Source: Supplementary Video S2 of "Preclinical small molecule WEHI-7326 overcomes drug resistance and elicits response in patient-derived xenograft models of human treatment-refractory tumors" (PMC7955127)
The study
The authors made a new small molecule, WEHI-7326, as a candidate anti-cancer drug. They test what it does to the cell cycle, division and survival of human cancer cell lines in culture, and to tumours in mice.

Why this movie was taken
It is the drug-treated half of a pair; Video S1 shows the same cells given vehicle only. The cells are SW480, a human colon carcinoma line, carrying H2B-mScarlet-I, a red histone tag that marks chromatin. They were filmed live on an IncuCyte S3. Grey is the transmitted-light image, showing cell outlines. A green signal is also recorded; the main text does not say what it reports, so its meaning is unsure. Single panel. The printed clock runs from 0d 0h 0m to 1d 0h 0m; with about 145 distinct frames, this is roughly one every 10 min (inferred). Scale bar 200 µm; printed field 0.88 x 0.65 mm. The drug concentration is not given in the main text.

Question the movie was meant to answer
What happens, if anything, to the shape, chromatin, division and survival of SW480 cells during one day with WEHI-7326, and when?

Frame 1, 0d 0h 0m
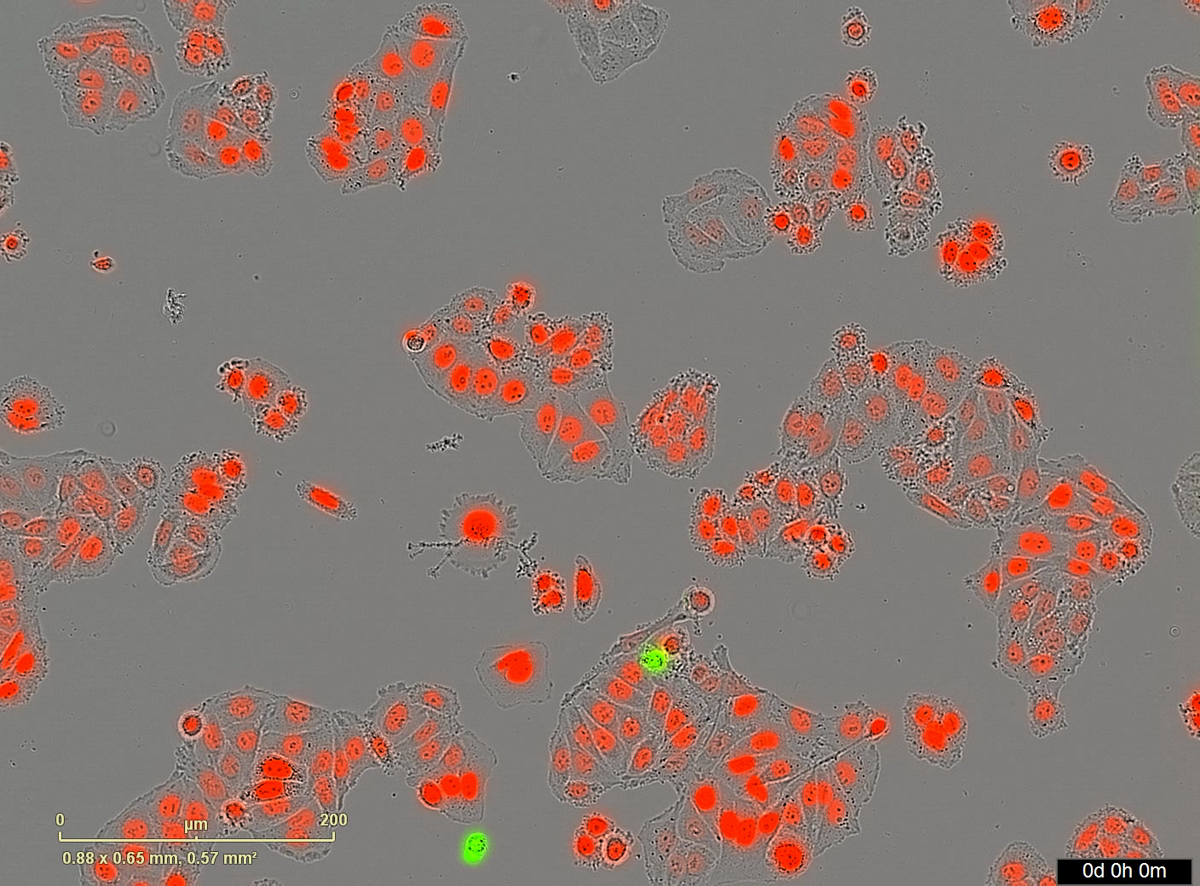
SW480 colon carcinoma cells grow here as they usually do, in flat epithelial islands held together by cell-cell contacts, alongside smaller clumps and a few single cells. H2B-mScarlet-I is built into their nucleosomes, so it shows the shape and compaction of the chromatin. In a normal cycle, an adherent cell copies its DNA, rounds up as it condenses its chromosomes, separates them on a microtubule spindle, then divides and spreads again, with mitosis itself typically taking about an hour. Since a day is close to one SW480 cycle, most cycling cells should attempt division during the movie, so a block by WEHI-7326 at entry, within mitosis or afterwards could be distinguished.

At this first time point the population is mostly in interphase: most cells are spread, with smooth oval nuclei and small dark spots that are probably nucleoli, where H2B is sparse. Nuclear brightness varies widely, probably mainly through unequal reporter expression. A few isolated cells have very large nuclei, one deeply notched, suggesting pre-existing polyploidy. Only scattered cells are rounded, and one frame cannot tell mitosis from poor attachment or death. Two compact, rounded cells carry the second, undefined signal; they may be dying, which would be background death if treatment has only just begun.

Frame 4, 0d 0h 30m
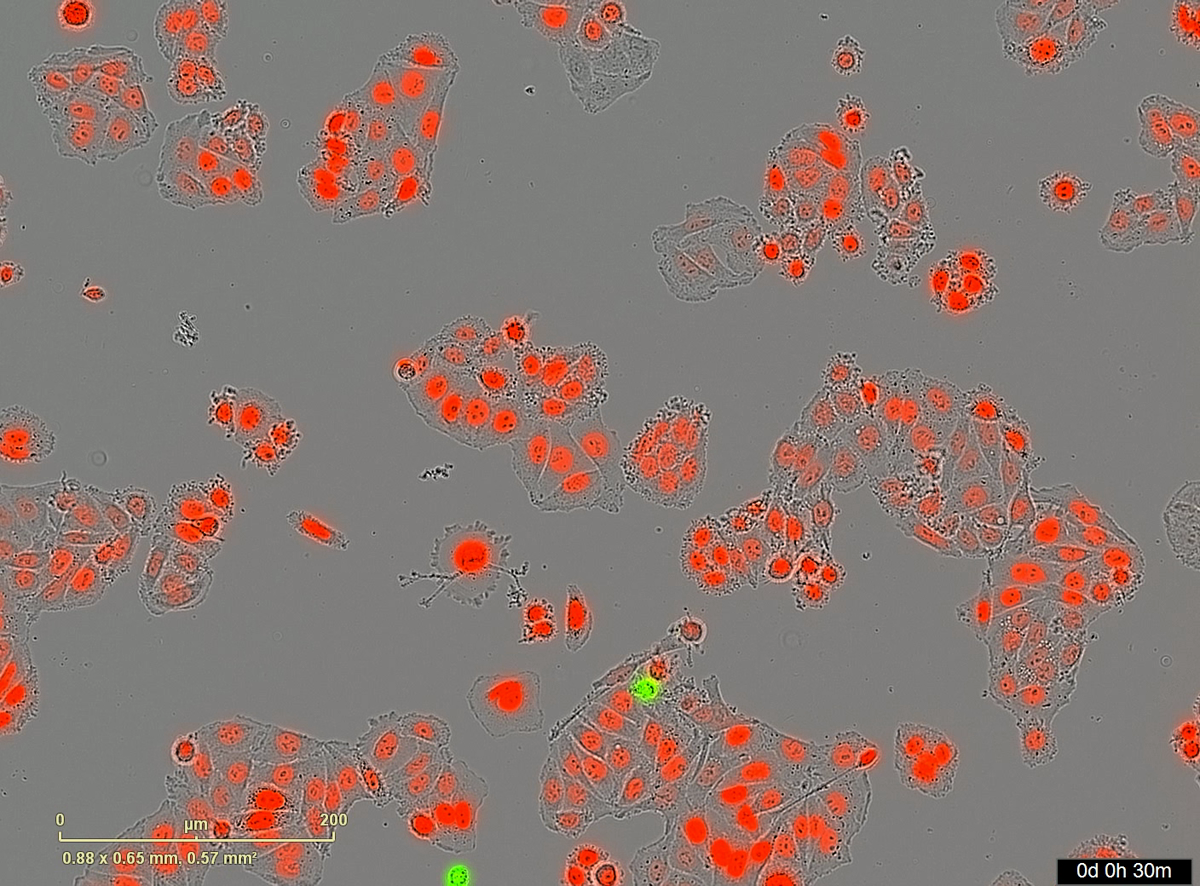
Mitotic entry probably continues in the first half hour. At the edge of a compact clump, one cell that had been spread, with an oval nucleus, has rounded up within about the last ten minutes and now has a bright, refractile border. Such rapid rounding fits early mitosis, when focal adhesions are dismantled and cortical actomyosin tension and osmotic pressure make the cell a sphere. The H2B signal is too blurred here to confirm condensed chromosomes, so detachment or early death remains possible.

Several cells already rounded at the start, including the two at the tip of the large island, stay rounded without visibly dividing. Thirty minutes is still within a normal mitosis, so this is not yet evidence of arrest. Most cells remain spread in interphase with intact junctions, and the very large notched nucleus keeps its shape. No additional cell clearly gains the undefined signal, so there is no sign of rapid, general toxicity.

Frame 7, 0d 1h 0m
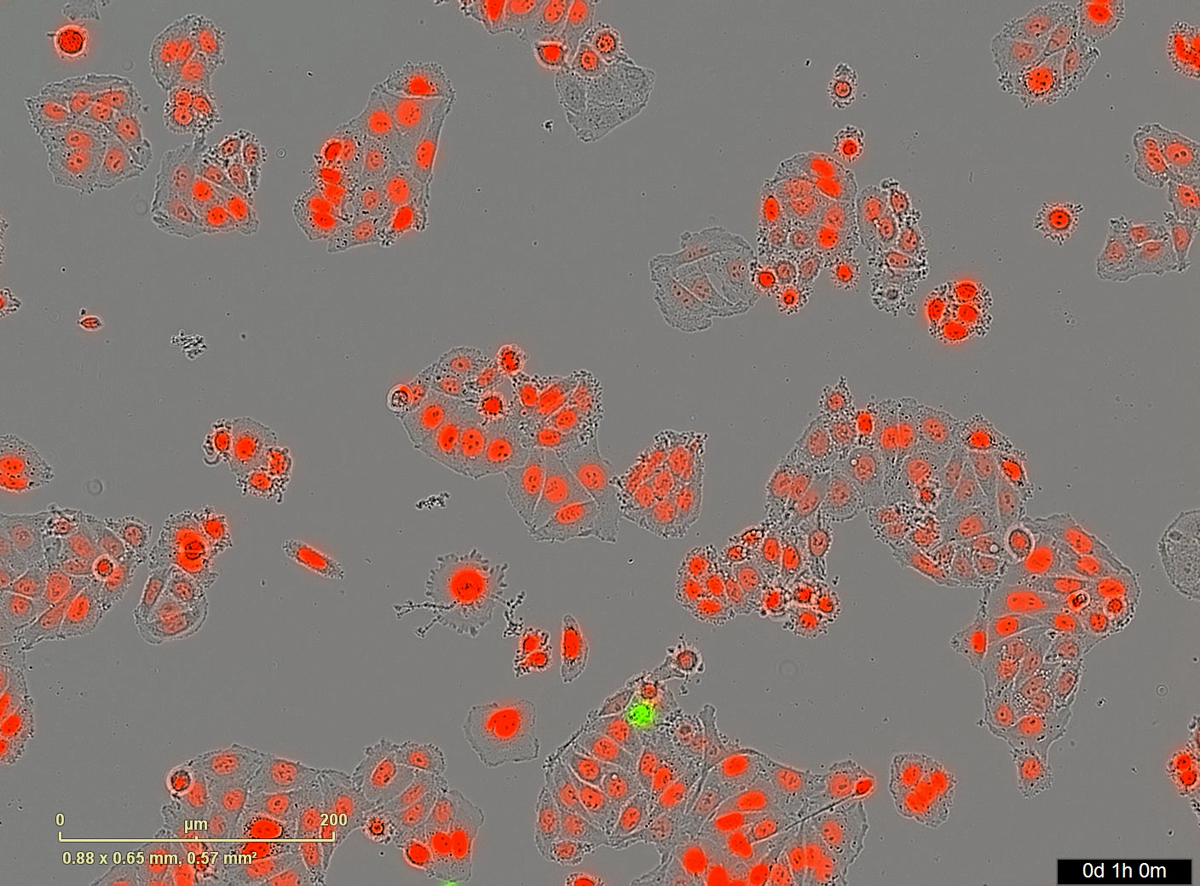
More cells are leaving the spread interphase state, so WEHI-7326 has not blocked mitotic entry at this stage, if this rounding is mitotic. In the right-hand island, a cell at a narrow junction between two lobes becomes a refractile sphere within about ten minutes. In the central island, another rounds more gradually while its H2B-labelled chromatin draws into a smaller, denser mass. A formerly elongated cell in the lower-left island also rounds up. Rounding with chromatin compaction, while neighbours stay flat, fits prophase to prometaphase better than general detachment.

I see no clear anaphase or pair of separating daughters. Several cells round since the start, including those at the tips of the central and large lower islands, remain so after an hour. That is near the usual length of mitosis, so delay is possible but unproven, and some may simply be dying or poorly attached. No further cell clearly gains the undefined signal; one positive cell is mostly lost from view only because the field shifted.

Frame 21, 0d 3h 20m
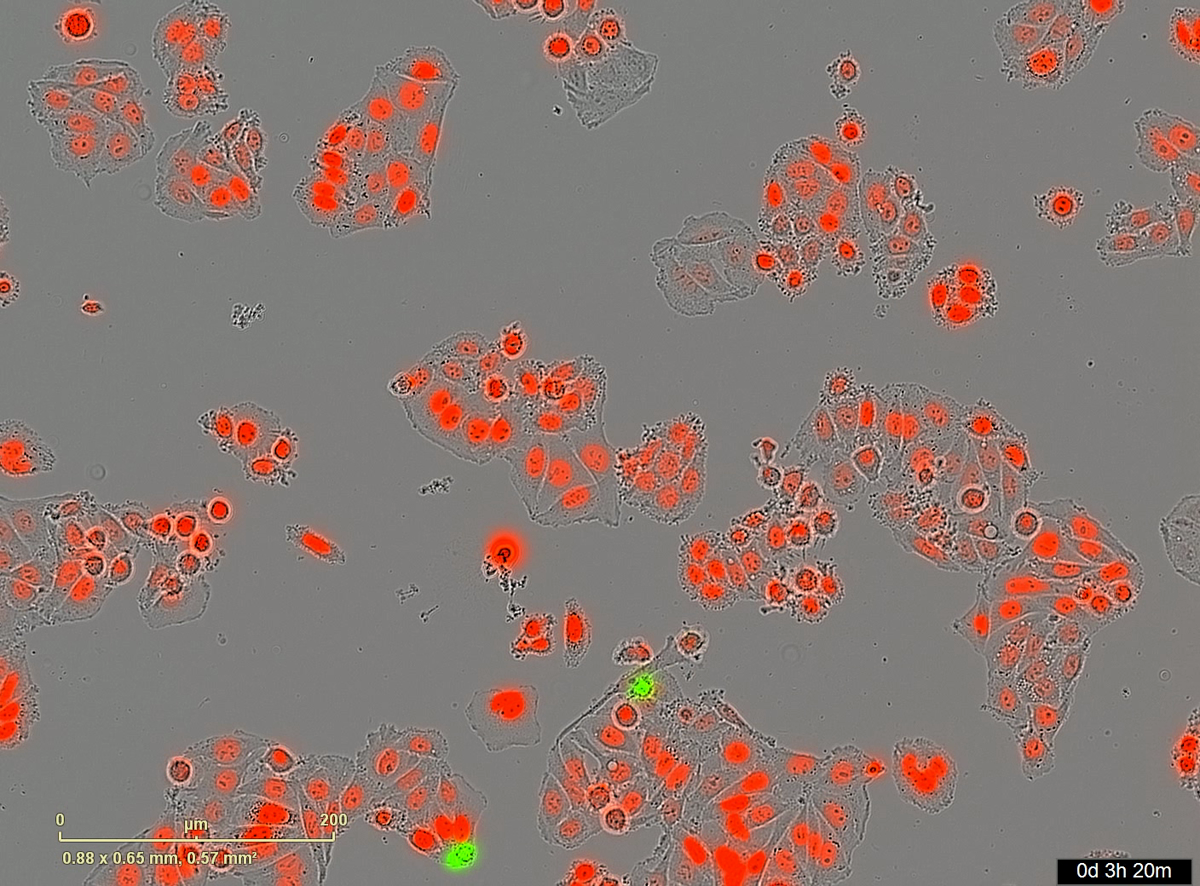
Cells now enter the rounded state faster than they leave it, the first good evidence that WEHI-7326 is holding them in mitosis rather than blocking entry. The cell at the junction between the right island's two lobes is still a sphere more than two hours after rounding, well past a normal mitosis. New spheres join it: several in the left-hand cluster, a group bridging the two central-right clumps, and one beside the positive cell on the large lower island, round since about 2h 10m. The giant, isolated spread cell retracts between about 1h 50m and 2h 30m, so probable polyploid cells can round too.

I see no clear anaphase, though crowded clumps could hide a division. Probably kinetochores lack stable spindle attachment, so the checkpoint restrains APC/C and cyclin B persists; the movie cannot show that. Most neighbours stay spread, and no new cell clearly gains the undefined signal, which argues against general detachment or rapid killing.

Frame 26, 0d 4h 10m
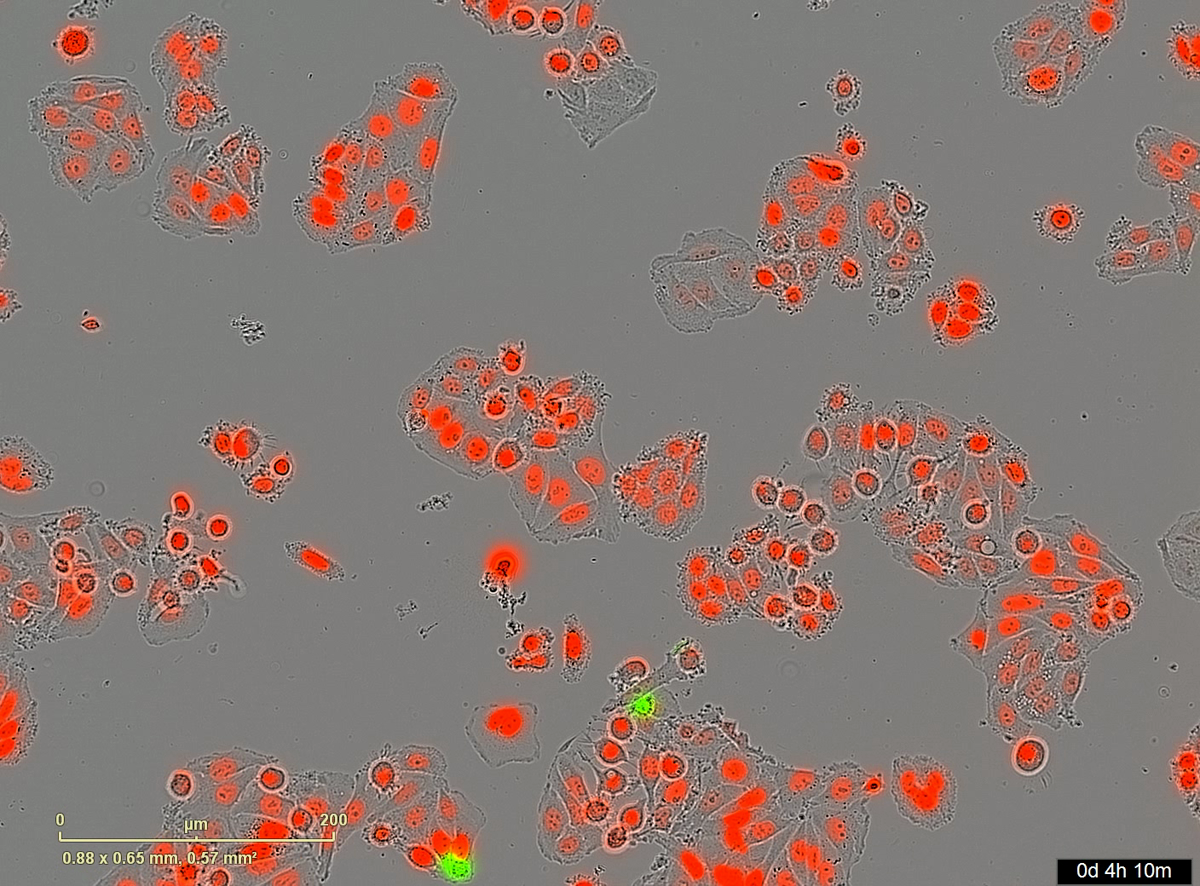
Mitotic entry continues while exit remains blocked or badly delayed, so rounded cells are accumulating. At the lower tip of the right island, two nuclei lie close together with no clear wall between them. From about 3h 40m the surrounding cytoplasm pulls in, at 3h 50m it is a dumbbell with two H2B masses, and by 4h 0m it is one sphere about 25 µm across, against about 20 µm for typical spheres. This is probably a binucleate cell, or sisters still joined, taking two sets of chromosomes into one mitosis. Others round in the middle of the central island, along the upper edge of the right island and in the large lower islands.

The older spheres hold: the cell at the junction of the right island's lobes has been round for over three hours. In the bridging group, two rounded cells push out long, H2B-containing protrusions, then draw them back by 3h 50m and are nearly round again. Probably a contractile cortex briefly gives way, so distortion alone does not mean death.

I see no convincing anaphase. This asynchronous accumulation fits cells reaching mitosis at different times and arresting there, probably through the spindle checkpoint. The strong undefined signal still marks only the same two bodies, with a faint trace on debris at the large lower island's tip, so arrest clearly precedes any widespread death.

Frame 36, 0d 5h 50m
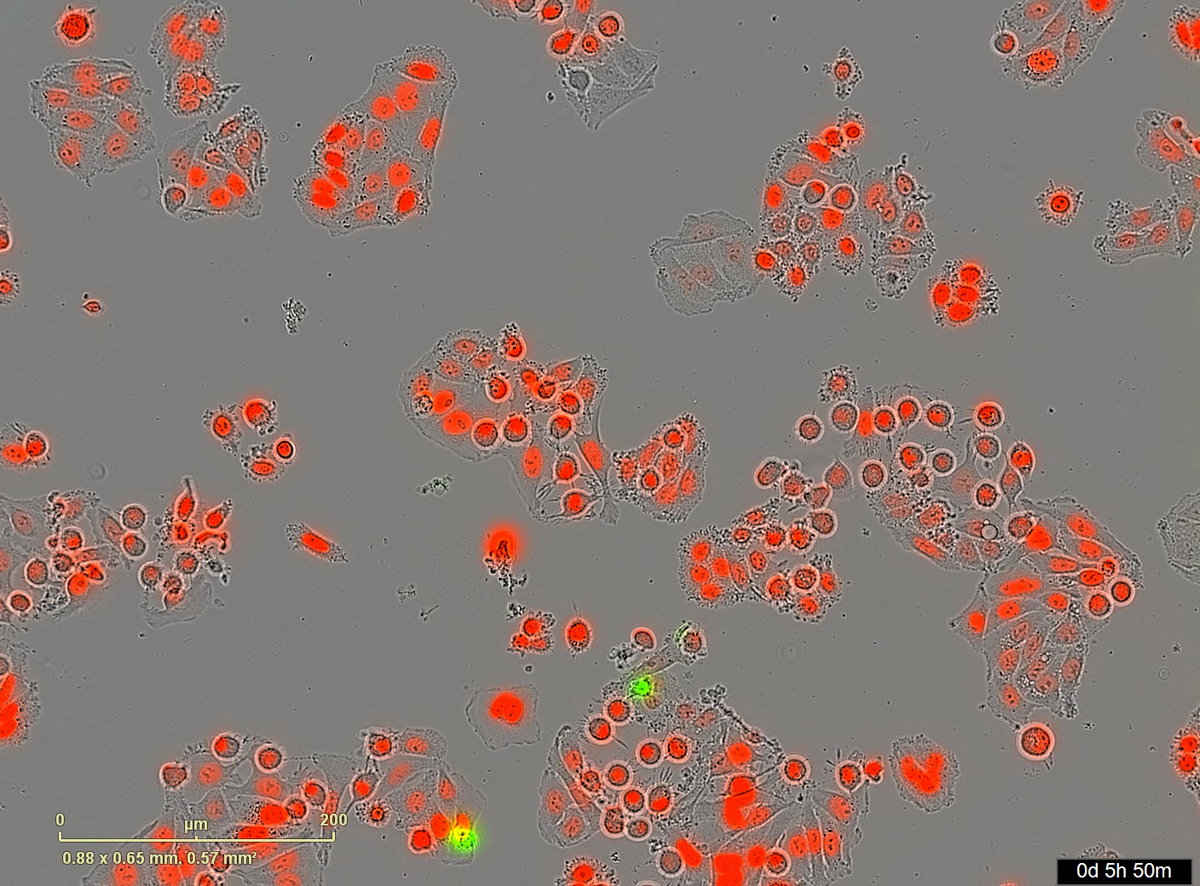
SW480 cells are still entering mitosis and most are failing to leave it, so spheres now dominate parts of several islands. The upper edge of the right island has become a row of them, and many more stud the large lower island. In the central island, broad cells that were flat at 4h 10m are round by 5h 50m. Thin processes join some new spheres to their surroundings, probably retraction fibres, which mitotic cells leave along former adhesion sites. An isolated elongated cell rounds only in the last twenty minutes or so, showing that neighbours are not required.

At the right edge of the left-hand cluster, some earlier spheres become irregular or pointed after about 5h. This could be slippage out of mitosis without division, or early death; the blurred H2B signal cannot decide. I see no convincing anaphase. The upper-left islands stay largely flat, probably in interphase, and the undefined signal remains strong in only the same two cells, so widespread death is still not evident.

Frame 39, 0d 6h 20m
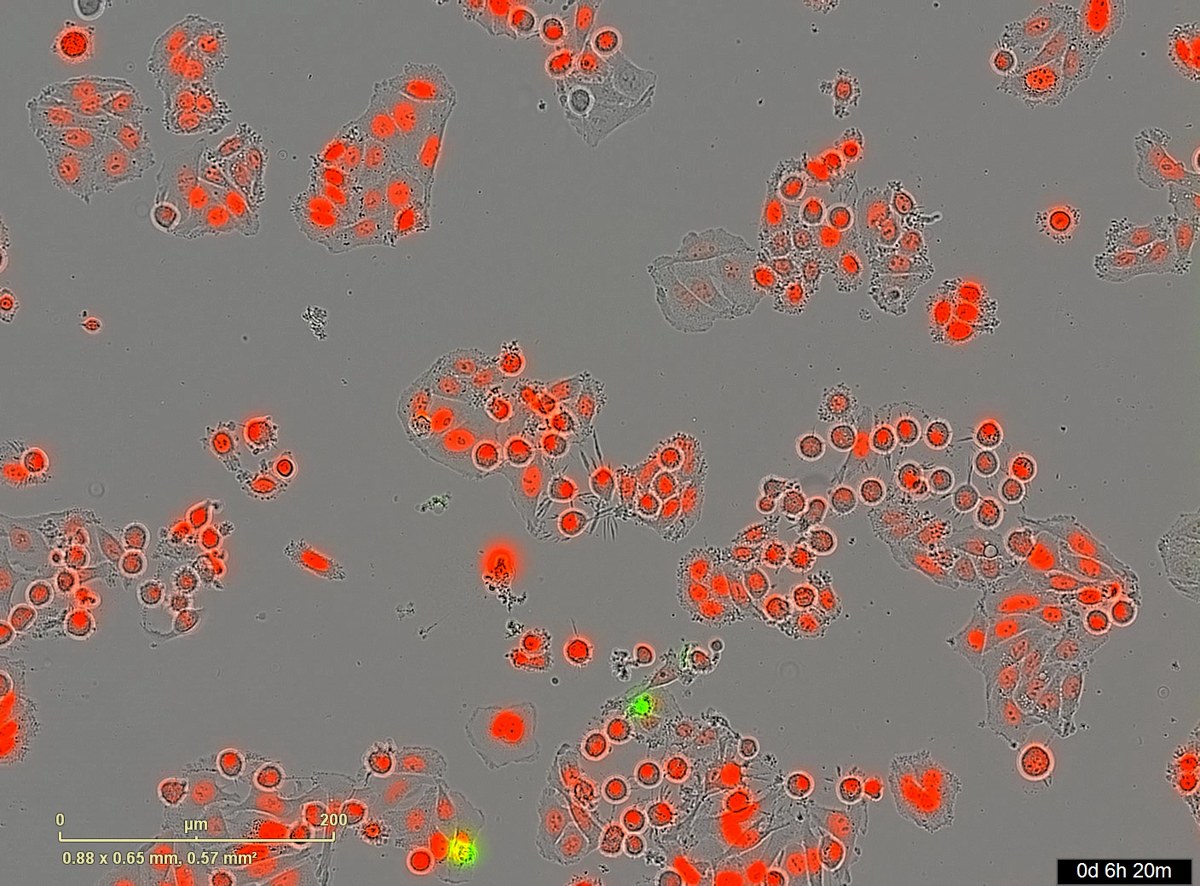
SW480 cells keep entering mitosis, and one now shows how the adherent shape is dismantled. The flat, elongated cell linking the central island to the clump beside it collapses into a compact body within about ten minutes. Straight fibres then fan out over the ground it had covered and persist for the next twenty minutes. This strengthens the retraction-fibre reading: probably focal adhesions disassemble and cortical actomyosin contracts, while remaining integrin contacts anchor the fibres, as in normal mitotic rounding. That adhesion memory argues against simple detachment.

Other cells follow at different speeds. One between the right island's lobes rounds within ten minutes, while a long, thin cell on the large lower island takes about thirty to draw in its process and become a small sphere.

The older spheres in the right island's upper row persist, and I see no convincing anaphase, so entry still outpaces exit. The left cluster's pointed cells keep changing shape without respreading clearly, leaving slippage unproven. The undefined signal is strong in only the same two cells.

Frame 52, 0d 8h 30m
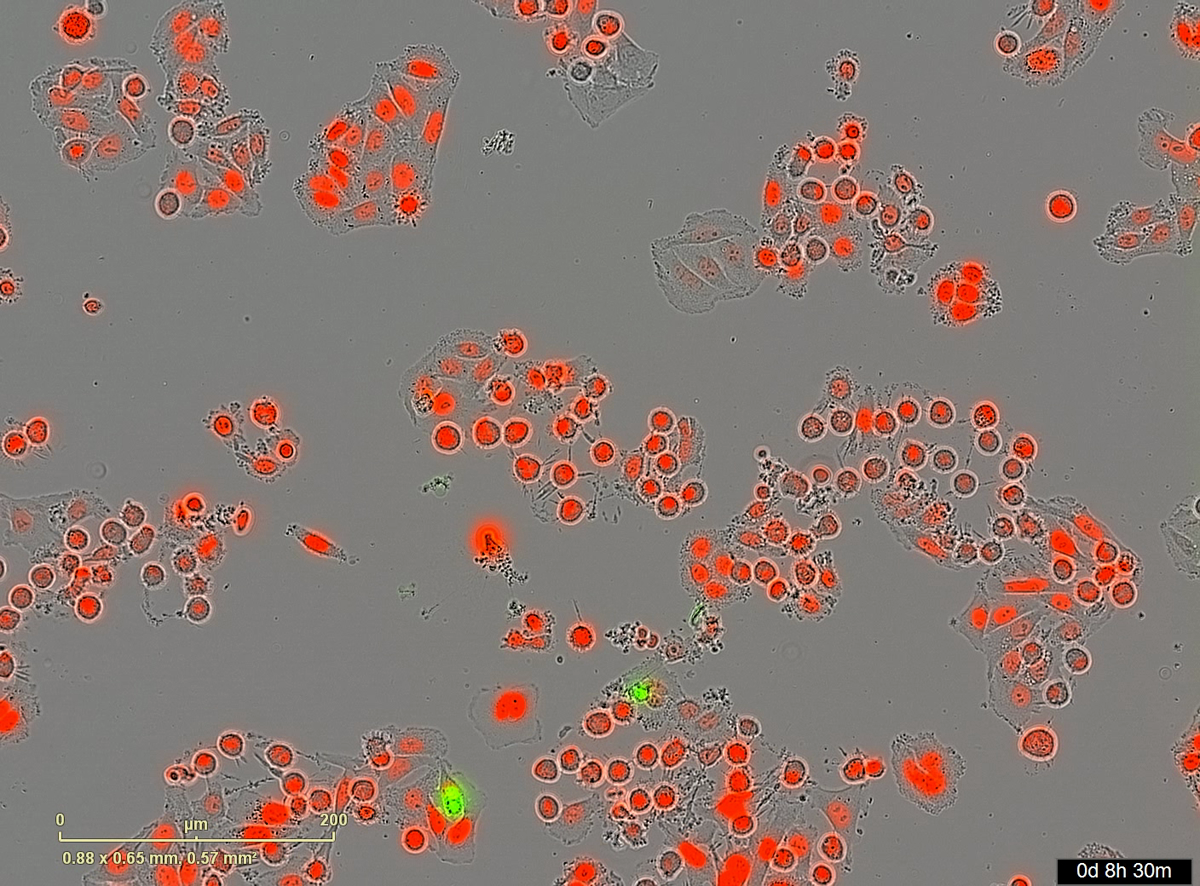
SW480 cells are still entering mitosis without visibly completing it, and entry now reaches islands that had stayed flat. Several cells in the upper-left islands and in the lower lobe of the right island round up. Two broad cells along the lower edge of the central island follow, one by about 7h 0m and the next by 7h 50m, over fibres left on its old footprint. Such staggered rounding fits each cell being caught when its own cycle reaches mitosis.

The right island's upper row has held its spheres for over two and a half hours, with no convincing anaphase, so prolonged checkpoint arrest remains the best explanation. The notched-nucleus cell stays flat, arguing against general loss of adhesion.

In the left cluster, one cell has now left arrest alive. It was a sphere by about 2h 40m, was drawn out and lumpy from about 5h, and by 7h 50m is flat again with a single broad H2B mass and no sister. That is mitotic slippage: probably cyclin B fell too low to sustain mitosis, and the cell re-adhered undivided. Its H2B-bright neighbours keep changing shape, and one rounded cell moves away from the group; their fate is open.

The lower body with the undefined signal has travelled almost 70 µm since the start and now lies over flat cells. It has no visible H2B of its own, so it remains compatible with a loose dead cell.

